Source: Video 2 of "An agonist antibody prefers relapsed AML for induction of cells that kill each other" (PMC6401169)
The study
The authors take cells from patients with acute myeloid leukaemia (AML), newly diagnosed or relapsed, treat them in culture with an agonist antibody (clone 3D9) against the thrombopoietin receptor, and test what the treated cells become and what they do.

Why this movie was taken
It is one of two live recordings at the single-cell level. Video 1 starts from the whole AML population; this one starts from the CD34+/CD38- population, which the authors regard as AML stem cells, here from relapsed AML. These cells were kept with the antibody (10 μg/ml) for 4 days, then cultured with undifferentiated AML cells, at 2 treated cells to 1 undifferentiated cell, in a 96-well plate at 37 °C and 5% CO2. Single bright-field view; no fluorescent marker is described, so the orange tint reports nothing. The cell types are not labelled in the frames. Recorded for 6 h; 71 frames, so about 5 min apart if evenly spaced (interval not stated). No clock or scale bar is visible.

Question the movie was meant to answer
How do antibody-treated cells and undifferentiated AML cells behave when cultured together, and does either kind change over time?

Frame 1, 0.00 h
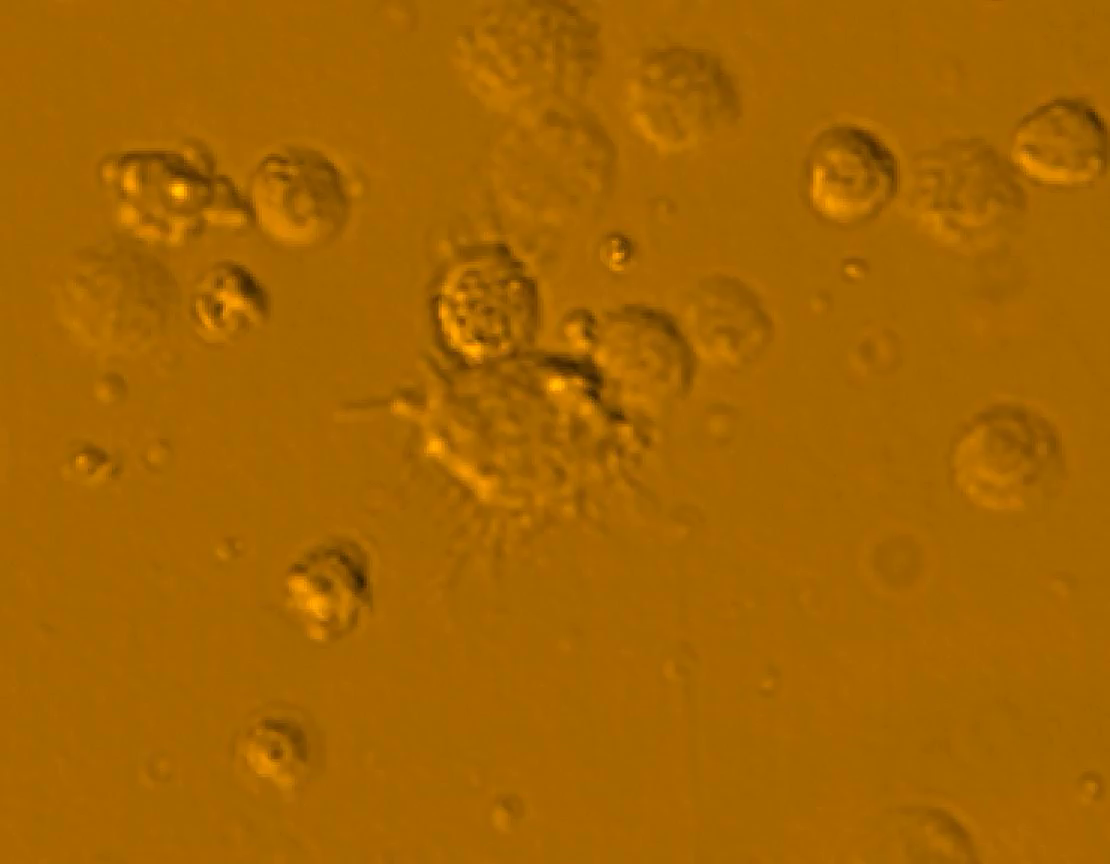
The system is a mixed culture of human leukaemia cells. AML blasts are myeloid progenitors arrested before maturity, and the rarer CD34+/CD38- cells are thought to sustain the disease. Thrombopoietin normally activates its receptor, c-Mpl, through JAK2-STAT signalling, supporting stem-cell maintenance and megakaryocyte development; an agonist antibody can trigger the same receptor, but signal differently and push cells toward other fates. Earlier work with such antibodies reported that AML cells took on dendritic- or killer-like features. Here, treated cells meet untreated ones, to test whether they mature further, ignore them or harm them.

At the start, one cell has already attached and spread, extending many fine filopodia-like spikes around its margin and one longer process. This suggests an organised actin cortex and adhesion, unlike the mostly round, loosely settled cells around it. It is probably an antibody-treated cell that has become dendritic- or macrophage-like, though nothing labels it. It abuts a round, granular or vacuolated cell and overlaps a smoother one; a single frame cannot tell whether these contacts are recognition, attack or chance settling. Elsewhere a heavily blebbed cell, small shrunken cells and scattered fragments suggest that some cells were dying before recording began, so later deaths cannot automatically be blamed on contact.

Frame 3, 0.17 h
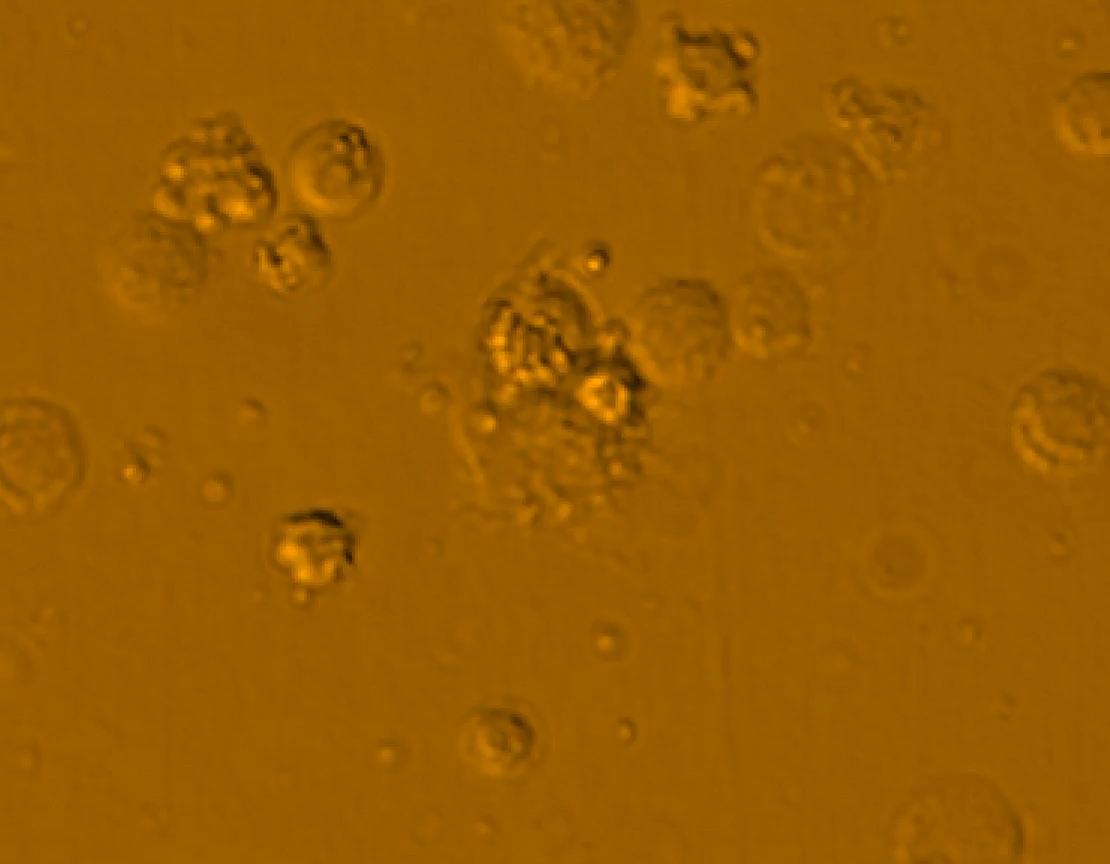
The spread cell is rapidly reorganising its actin-rich edge while keeping its neighbours close. Its long process shortens to a tapered tip and then disappears, most of the fine spikes are lost, and the free margin becomes a smoother, thinner sheet, though a slight focus change may hide some spikes. At the junction with its two neighbours, a thick fold changes shape within minutes and ends as a compact, ring-like structure, consistent with membrane ruffling, which dendritic cells and macrophages use to sample or engulf material. A thin veil now curves around the far side of the granular cell. This could be an early phagocytic wrap or the granular cell's own lamella; engulfment is not shown.

Away from this group, a nearly smooth round cell, if tracked correctly through the drift, becomes lobed between about 5 and 10 min. That speed suits actomyosin-driven blebbing, either motile or early apoptotic, and it needed no visible contact with the spread cell.

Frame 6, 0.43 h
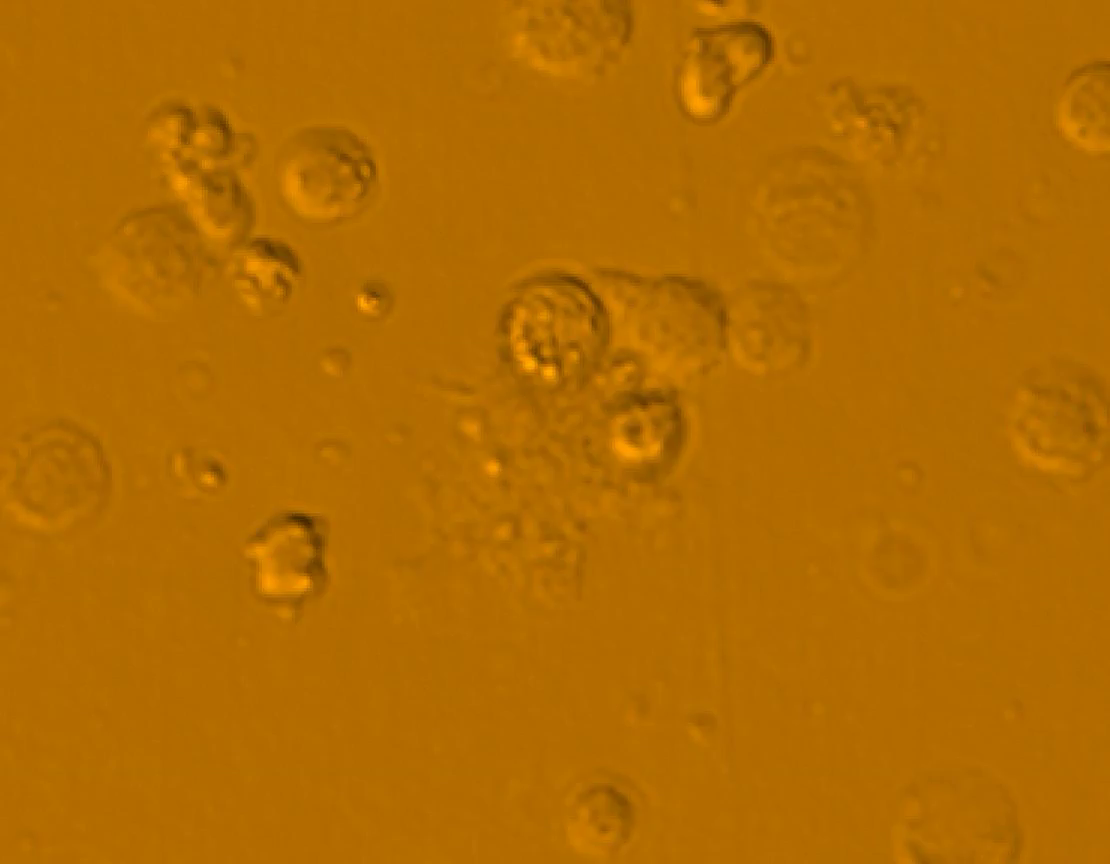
The spread cell is probably flattening further, its actin-driven edge advancing as a very thin lamella. Its body fades into a faint field of scattered granules with fine lines at the margin while nearby cells stay sharp, so focus alone is unlikely to explain it; early collapse of the cell would look similar. The veil around the granular cell now joins a continuous membrane edge reaching the smooth neighbour. The granular cell rounds up with a crisp border, so it is neither lysed nor clearly engulfed. The ring I read as a ruffle has become a discrete round body with a dark rim, so it may instead be a small cell, a corpse or a large vacuole.

Away from this group, two heavily blebbed cells trade many small blebs for a few large, smooth lobes within about 15 min. Merging blebs suit either late apoptosis or vigorous bleb-based shape change; neither cell touches the spread cell. The isolated lobed cell keeps remodelling too, so its cortex remains active.

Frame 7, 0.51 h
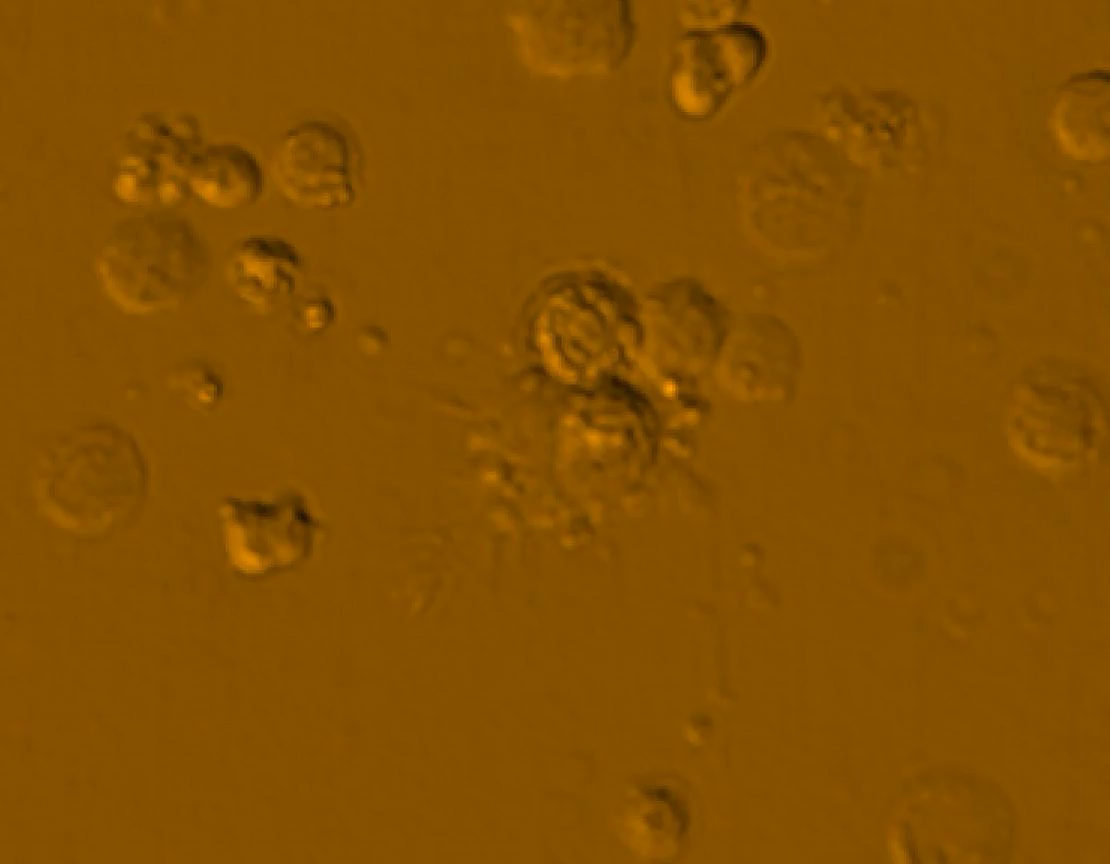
The spread cell has probably switched from flattening to contracting. Within about 5 min a thick, rounded body re-forms beside the granular cell, granules lie closer around it, and faint radial streaks persist beyond it, resembling retraction fibres left at adhesion sites. Actomyosin contraction would explain this; pre-death rounding or a shift in focus could contribute. The continued flattening I proposed was therefore temporary at most, and the dark-rimmed round body may have been part of this cell's thick centre, since it is no longer separate.

The granular cell now looks larger and more folded, with a broader, ruffled rim, so its own cortex is probably active. The membrane bridging it to the smooth neighbour is gone, and small bodies sit at the junction. They could be blebs or debris; neither engulfment nor killing is shown.

Away from this group, a blebbed cell's large lobes give way to many small blebs beside a smooth round body, suggesting fragmentation or continued bleb cycling rather than steady merging. The isolated lobed cell becomes angular.

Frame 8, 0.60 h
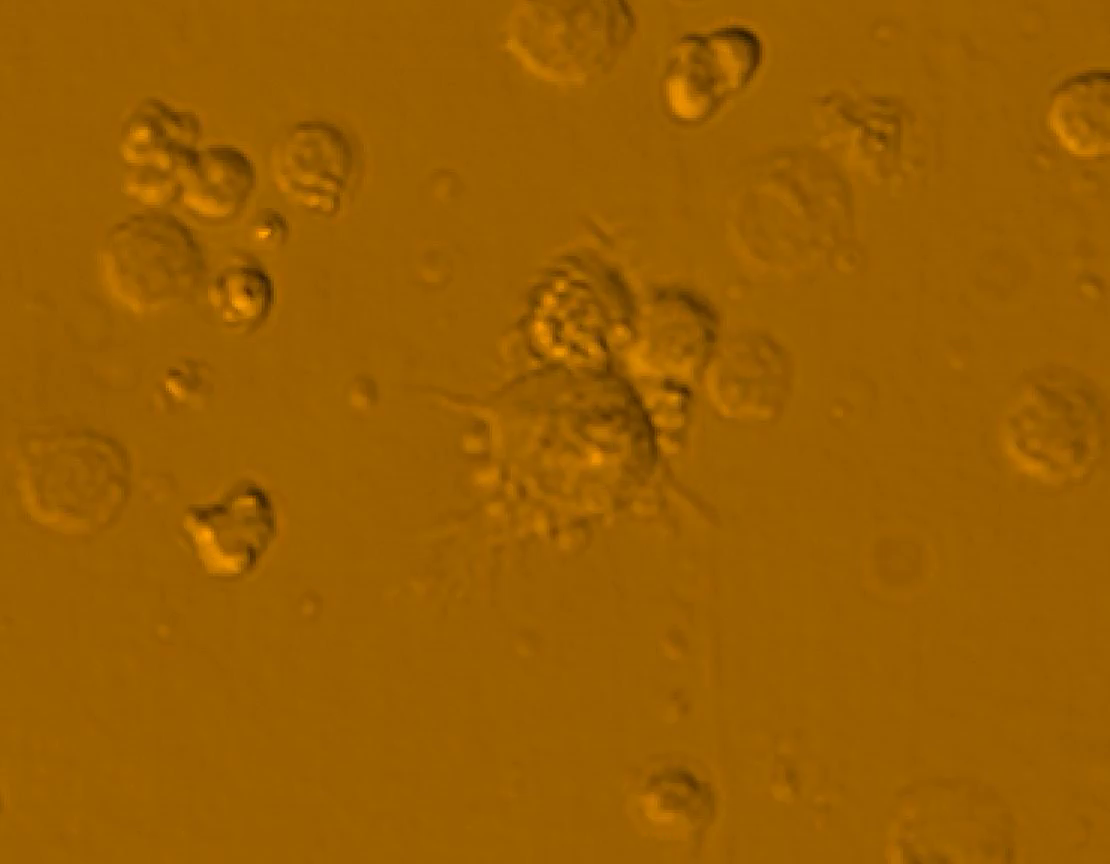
The spread cell is intact and has probably re-established a thick, tensioned body, with contraction now balanced by adhesion. Within about 5 min its indistinct mass becomes a continuous granular body with a smooth, arched border against its neighbours, drawn out at the sides into tapered processes. One process lies roughly along an earlier faint streak, so that streak may have been a retraction fibre still joined to the cell. This weakens my earlier suggestions of collapse and pre-death rounding. Small round bodies along the free margin could be blebs, retracting membrane or attached debris.

The granular cell's compact centre now sits within a ragged veil bearing a few fine spikes, suggesting that it is adherent and protrusive too, although the veil's owner remains uncertain. The smooth neighbour keeps its outline, so contact has not visibly lysed it.

Away from this group, the blebbed cell again shows fewer, larger lobes beside its smooth round lobe. Bleb cycling would explain this, but the blebs of a dying cell can also run together, so coarser lobes are not evidence of recovery. The isolated angular cell extends a pointed protrusion, consistent with continuing cortical activity.

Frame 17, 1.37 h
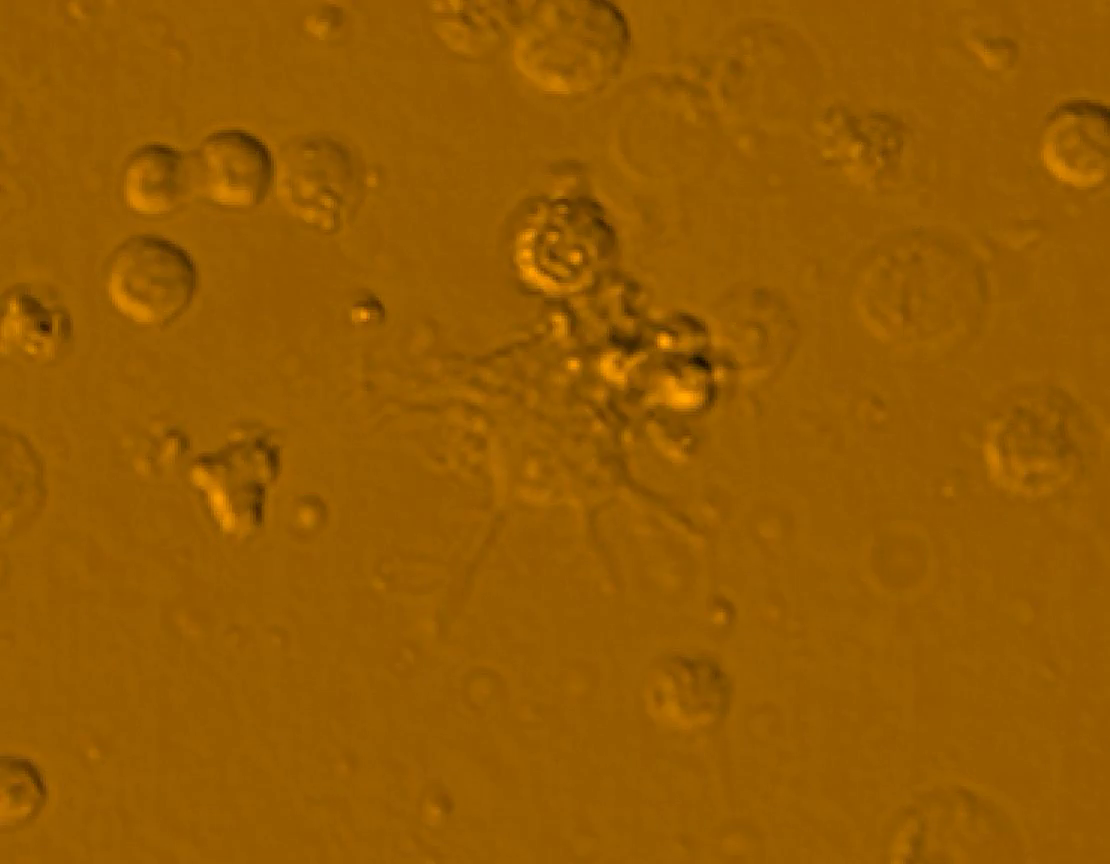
The smooth neighbour is probably dying while in contact with the spread cell. Its outline turned lobed within about 5 min and ragged by 0.86 h, and it is now a cluster of refractile round bodies, consistent with apoptotic blebbing and fragmentation. This supersedes my note that contact had left it intact. Contact killing is plausible, but spontaneous death or persistent blebbing remains possible, and engulfment is not shown.

The spread cell meanwhile flattens again and, from about 1.0 h, adds long, partly branched processes to the two side ones it already held, a dendritic-like shape needing actin-driven extension or retraction around adhesions. The granular cell rounds up and shifts away without lysing, so contact does not affect both neighbours alike.

Away from this group, another cell probably dies without touching it. Smooth at 0.09 h and blebbed at 0.17 h, it held two smooth, refractile lobes until about 0.8 h; both then fade and broaden, leaving pale discs by 1.03 h. Apoptosis followed by loss of membrane integrity, known elsewhere as secondary necrosis (PMC5752838), fits this sequence better than division and spreading. A second blebbed cell becomes two smooth bodies joined by a faint bridge by 0.77 h, perhaps the same course at an earlier stage.

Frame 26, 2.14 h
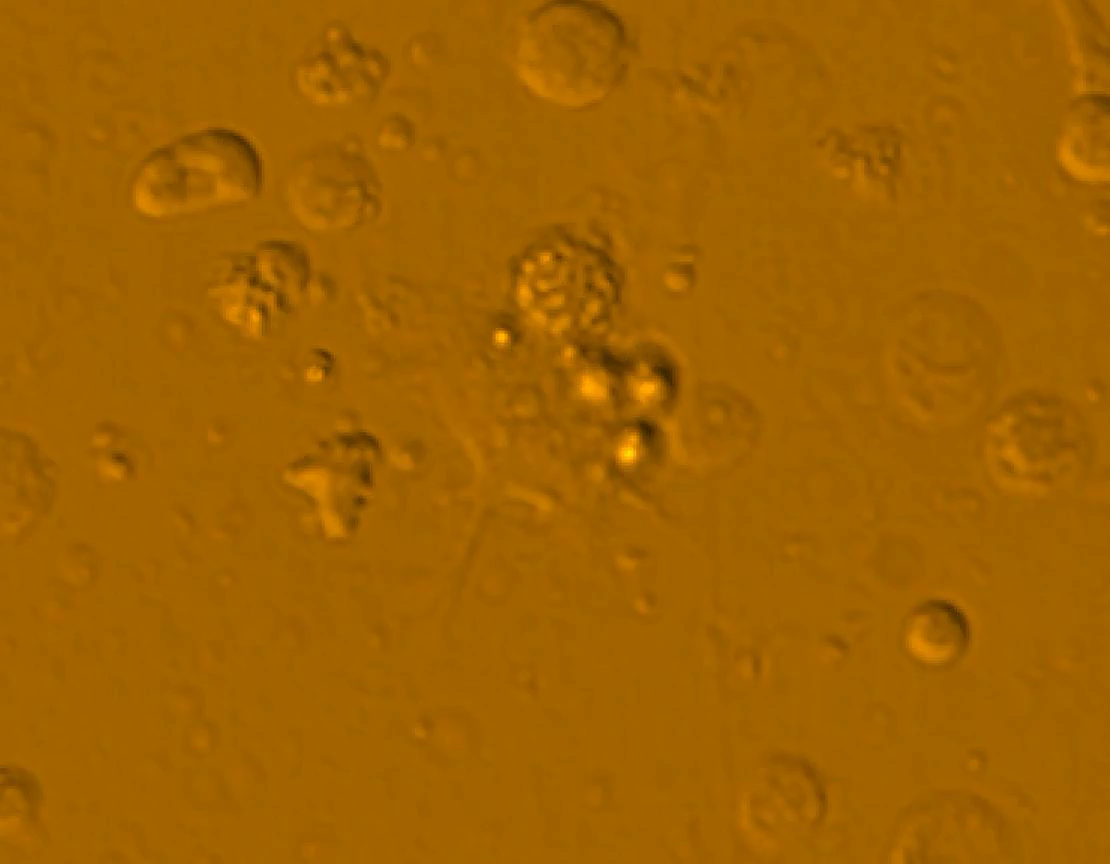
Blebbing starts again in cells that are not touching the spread cell, so contact killing is only one possible cause of death here. A smooth, round, isolated cell holds its shape until about 1.8 h, then is heavily blebbed by 1.9 h, and a loose granular cell becomes lobed within the last 5 min. Both suit early apoptosis, though reversible blebbing remains possible, especially in the second.

The smooth neighbour was not simply fragmenting at 1.37 h: its lobes merge into an elongated body by 1.7 h, before it becomes three compact, refractile spheres. That favours apoptotic bodies, whose membranes are still intact. The spread cell loses its branches and its body fades to a thin sheet, but two straight processes, each about as long as the granular cell is wide, persist at 2.06 h, so it stays anchored. No sphere is clearly inside it. The granular cell settles back against it, briefly shows a ragged veil, and stays rounded and intact.

The pair joined by a bridge merges into one bean-shaped body by about 2 h. Both halves arose within one blebbed cluster, so this looks like coalescing lobes rather than a division; one constricted living cell remains possible.

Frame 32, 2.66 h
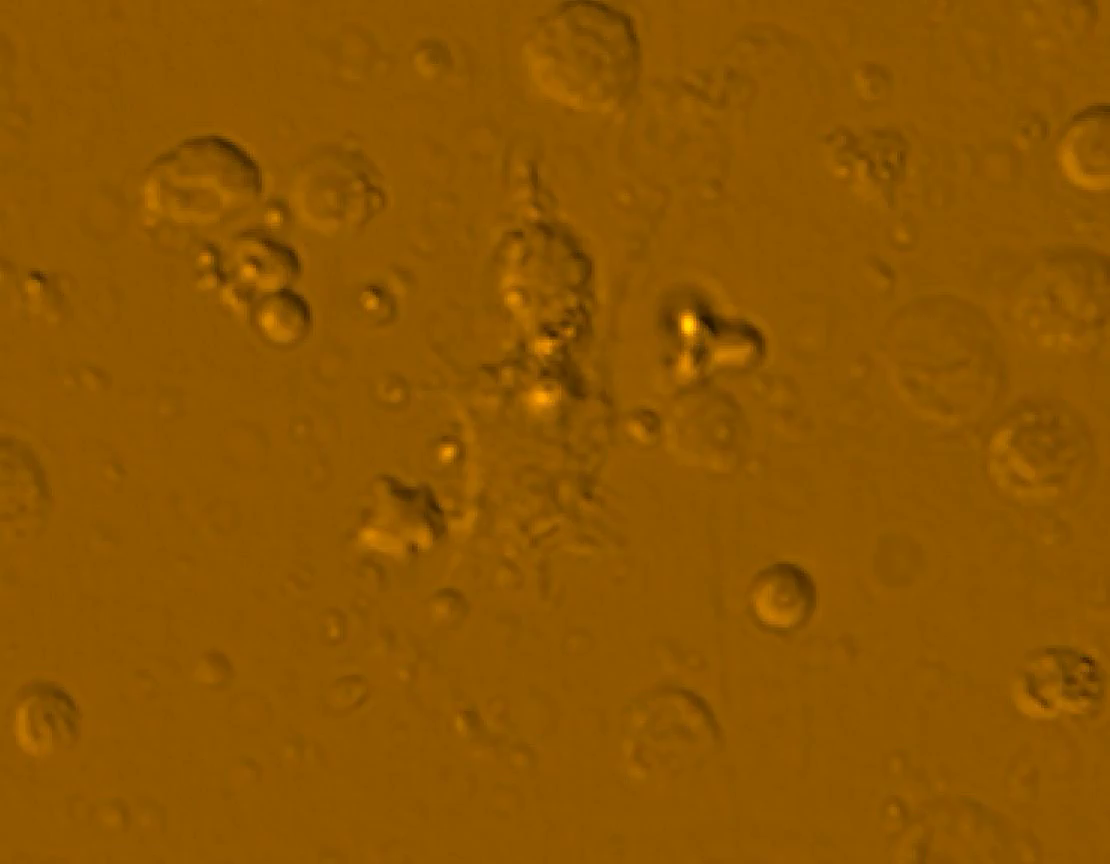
The granular cell is alive and motile: within about 10 min it throws out a broad crescent-shaped veil, rounds up again, then polarises, ending with a narrow, spiky process pointing away from the spread cell. This repeated extension and retraction suits actin-driven ruffling, so the ragged veil was probably its own. It may itself be a treated, dendritic-like cell rather than a target.

The three refractile spheres part by 2.4 h. One stays wedged between the granular and spread cells, perhaps bound as prey, though no uptake is shown; the others move off as a joined, lobed body that keeps changing shape. That weakens my reading of three separate apoptotic bodies, though dying cells can also remodel.

The spread cell stays flat, keeping one thin, straight process until about 2.57 h. An irregular, blebbed cell approaches its margin, briefly looking flatter and ragged, while a loose round cell moves the opposite way. Uniform flow therefore cannot explain both; crawling is plausible, but attraction is unproven.

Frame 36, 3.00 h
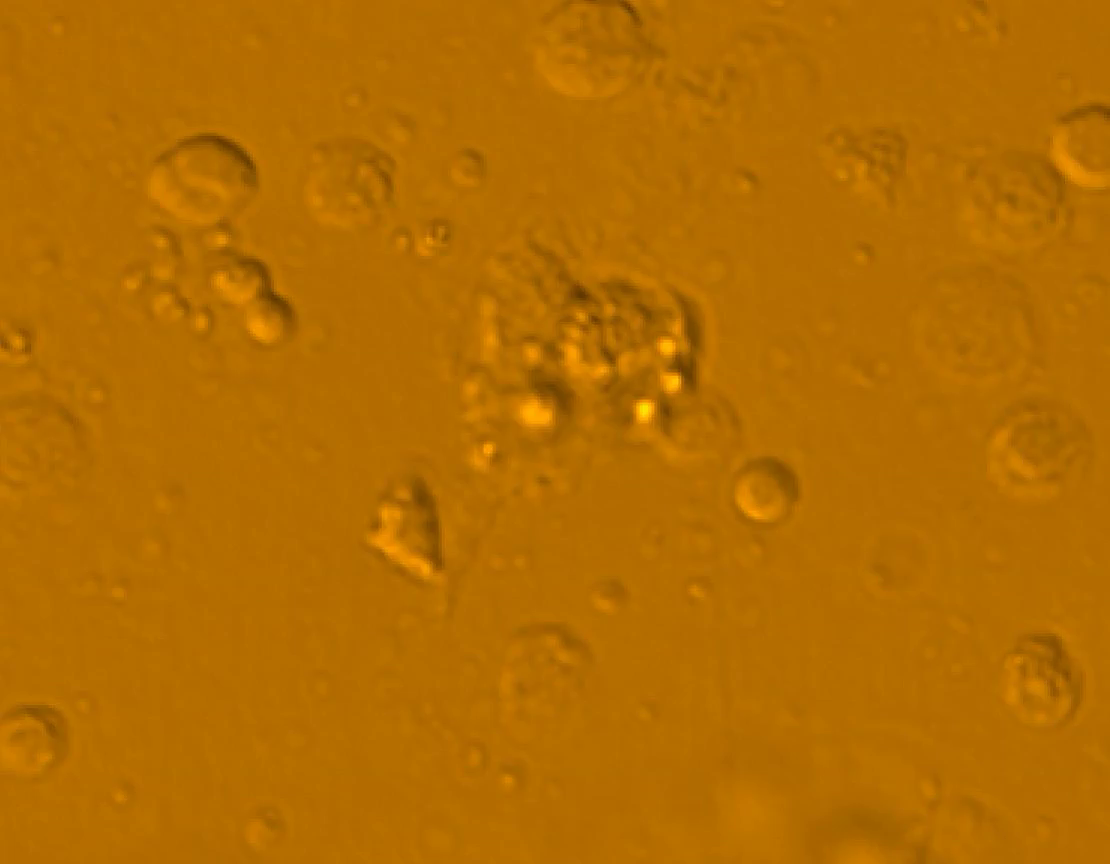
The spread and granular cells are probably gathering refractile material into one tightly joined, ruffling complex, as expected of phagocyte-like cells. The lobed body that had moved off is back against them within about 5 min, drawn out into elongated segments. It then lies along the granular cell's edge and, by 3.0 h, is no longer distinct, leaving small refractile beads at that margin. Capture and break-up would explain this, as would a living cell that crawled back and spread; internalisation is not shown. The remaining sphere shifts beside the group but persists.

The spread cell first stretches an arched margin, suggesting tension between adhesions, then ruffles and withdraws toward the granular cell, leaving a faint thread like a retraction fibre. The granular cell flattens into a ragged sheet.

The nearby blebbed cell becomes a smooth, tapered wedge and remains separate, so its blebbing was probably not terminal. Farther away, another blebbed cell scatters small round bodies without contacting this group, favouring apoptotic fragmentation there.

